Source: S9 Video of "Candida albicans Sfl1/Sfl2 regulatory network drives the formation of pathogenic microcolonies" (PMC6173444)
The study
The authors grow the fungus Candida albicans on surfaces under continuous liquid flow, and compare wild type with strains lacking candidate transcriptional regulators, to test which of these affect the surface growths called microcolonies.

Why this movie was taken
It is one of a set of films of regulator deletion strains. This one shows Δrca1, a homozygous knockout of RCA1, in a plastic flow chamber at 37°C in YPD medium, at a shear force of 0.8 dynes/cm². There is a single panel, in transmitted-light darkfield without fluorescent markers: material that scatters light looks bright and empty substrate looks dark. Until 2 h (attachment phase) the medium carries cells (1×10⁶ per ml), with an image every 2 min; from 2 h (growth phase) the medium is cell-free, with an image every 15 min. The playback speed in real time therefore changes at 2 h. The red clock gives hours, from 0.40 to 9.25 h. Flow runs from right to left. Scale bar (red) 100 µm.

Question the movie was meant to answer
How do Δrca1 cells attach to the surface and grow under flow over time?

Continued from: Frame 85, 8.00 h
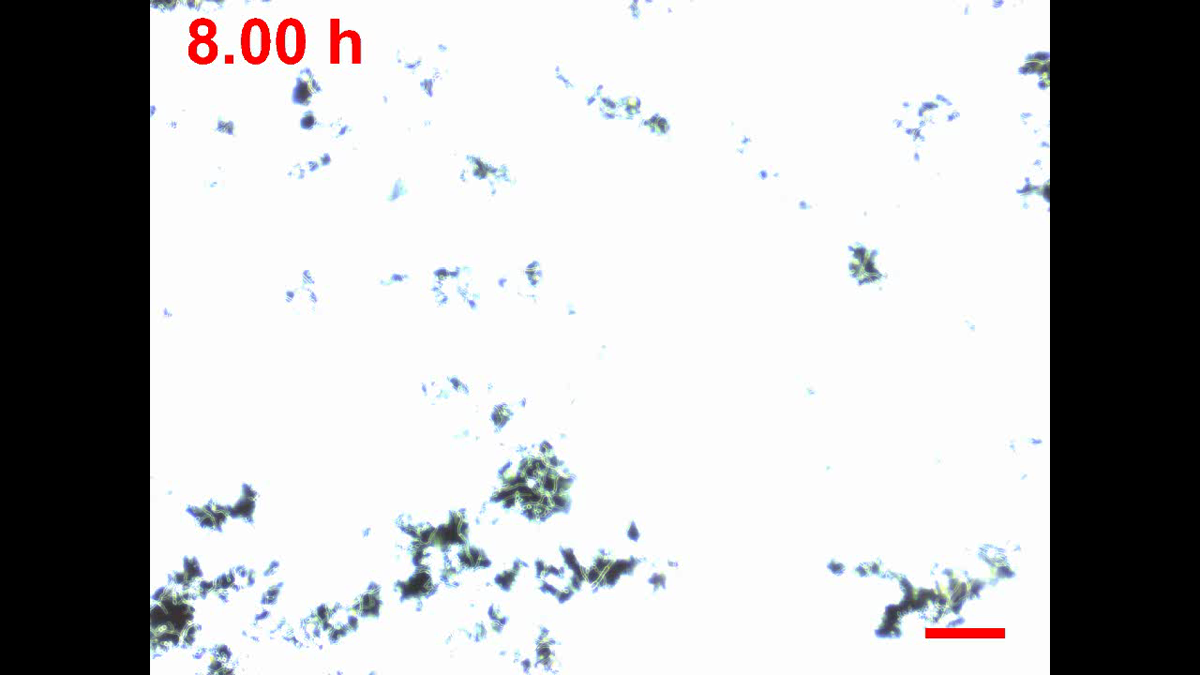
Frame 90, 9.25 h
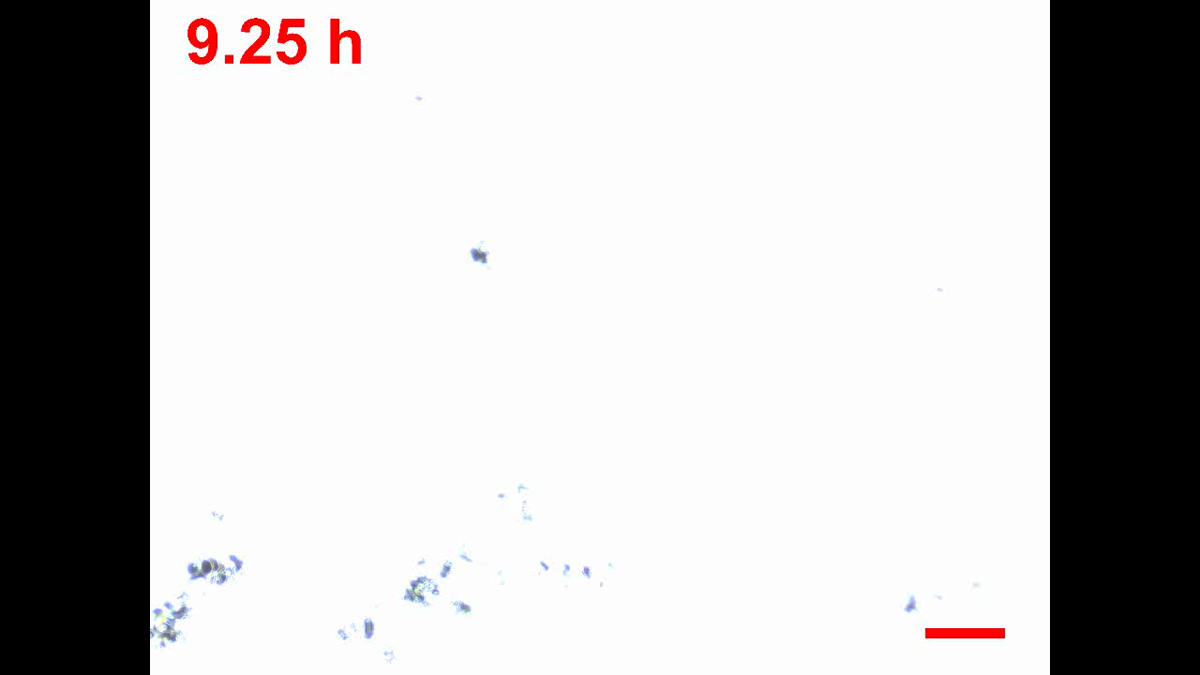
The Δrca1 biofilm is closing its last gaps and is nearly confluent at 9.25 h, with growth still outpacing visible loss. The hyphal mesh exposed below the centre, about 100 µm wide, changes little by 8.25 h, then breaks into smaller openings and is almost covered by 9.25 h. Filling occurs within the mesh as well as from its margins, which suggests lateral branching and budding along surviving hyphae, together with overgrowth or settling of neighbouring cells. Light scattered from thick surrounding layers may make closure look more complete than it is.

The cover is still being rearranged: an opening joins two lower gaps at 8.25 h, and a fresh one appears near the downstream edge at 9.25 h. Shear is probably shifting or stripping loosely held cells, which regrowth then replaces.

So far, Δrca1 cells attach, filament and build a retained biofilm despite early clump slippage. Rca1 is therefore dispensable for these steps. The contrast with the study's wild-type film, which has only about 4% of its field covered at this time, suggests that losing Rca1 goes with stronger retention and filamentous growth here, though one field per strain cannot show how general that is.

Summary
Δrca1 cells colonise plastic by adhering, filamenting and then multiplying where they are held. From the start of the clock to 0.40 h, attached cells and small groups, mostly yeasts, rise steadily from about 25 to 255 per mm². By 1.07 h many more have been captured and most residents carry germ tubes, a form known from other work to display hyphal adhesins. Clumps grow in steps too fast for division, so they probably catch filamentous cells and aggregates from the flow. Between about 1.2 and 2.0 h several clumps slip or stretch downstream while most single hyphae stay put.

Once the supply is cell-free at 2 h, growth in place takes over. Hyphae reach about 50-80 µm and form a loose mesh by 2.50 h. From about 2.75-3.25 h, short side branches and rounded cells, probably lateral yeast, multiply along filaments; the central clumps roughly triple their footprints by 4.25 h. Patches peel away by 5.00-5.50 h, but growth outpaces visible loss: the central microcolonies fuse by 6.75 h, and the biofilm is nearly confluent at 9.25 h. Later, to 22.25 h, brief openings at 10.00 and 11.75 h refill and the field then stays saturated, so late thickening or loss cannot be judged.

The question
Δrca1 cells attach readily as yeasts and, later, also as filamentous cells and aggregates. They stay mostly anchored, extend hyphae, and build microcolonies that merge into a nearly confluent biofilm. The movie shows this clearly: 0.40-1.73 h attachment and filamentation, 2.50 h sustained hyphal growth, and 5.50-9.25 h microcolony growth and fusion. Rca1 is therefore not essential for any of these steps under this flow.

Against the study's wild-type film, the mutant looks enhanced rather than impaired. Wild-type cells cover a similar area at 0.40 h, but many become short, chained, branching cells; cover peaks near 14% at 2.50 h, bright clumps are shed by 2.75 h, and only about 4% remains at 9.25 h, when Δrca1 covers essentially everything. Better retention, helped by longer hyphae, probably explains much of the gap: in a similar flow system, hyperfilamentous strains detached less and gained far more biomass (PMC6707306). Rca1 may thus directly or indirectly restrain filamentation or retention here. Caution is needed: there is one field per strain, 37°C growth in this kind of chamber is heterogeneous (PMC5715965), strain backgrounds may differ, and the study's Δtye7 and Δmcm1 films also approach confluence by 9.25 h, so the effect is not unique to Δrca1. Saturated scattering hides late thickness.

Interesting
1. Early germ tubes point upstream, with mother cells trailing (0.73-1.40 h), in roughly nine of ten cells that can be scored. Wild type shows the same bias, so it is a response to flow, not to losing Rca1. The tube may be the stronger anchor, with drag swinging the mother cell behind it; in other work germinated cells adhered far more strongly to catheter material than yeasts (PMC7595616). I am confident of the bias, less so of the cause. Reversing the flow after attachment, and testing *als3* or *hwp1* mutants, would separate anchorage from oriented growth.

2. Clumps slide or stretch while neighbouring single hyphae stay put (1.2-2.0 h), then hold position as they grow. Cell-cell cohesion may exceed basal anchorage until hyphae re-anchor the mass. Wild-type clumps are instead shed between 2.50 and 2.75 h, so re-anchoring may be where the strains part. I am fairly confident of the slippage, moderately of its cause. Stepped shear on wild type and Δrca1, with side-view confocal imaging, would test this.

3. Filamentation here contrasts with earlier work, in which an rca1 mutant made few germ tubes in serum and grew slowly in YPD (PMC3257301). Medium, flow or strain background may decide which effect dominates. I am confident of the contrast, not of its cause; restoring *RCA1* and comparing serum with YPD under the same flow would test it.

4. Patches peel off between 4.25 and 5.50 h, and clearing between 6.50 and 7.00 h exposes a hyphal mesh on which branches and small cells multiply before it is covered again. Surviving hyphae probably reseed the biofilm, although overgrowth or recapture could also contribute; my confidence is moderate. Tracking mixed fluorescent strains would distinguish these sources.

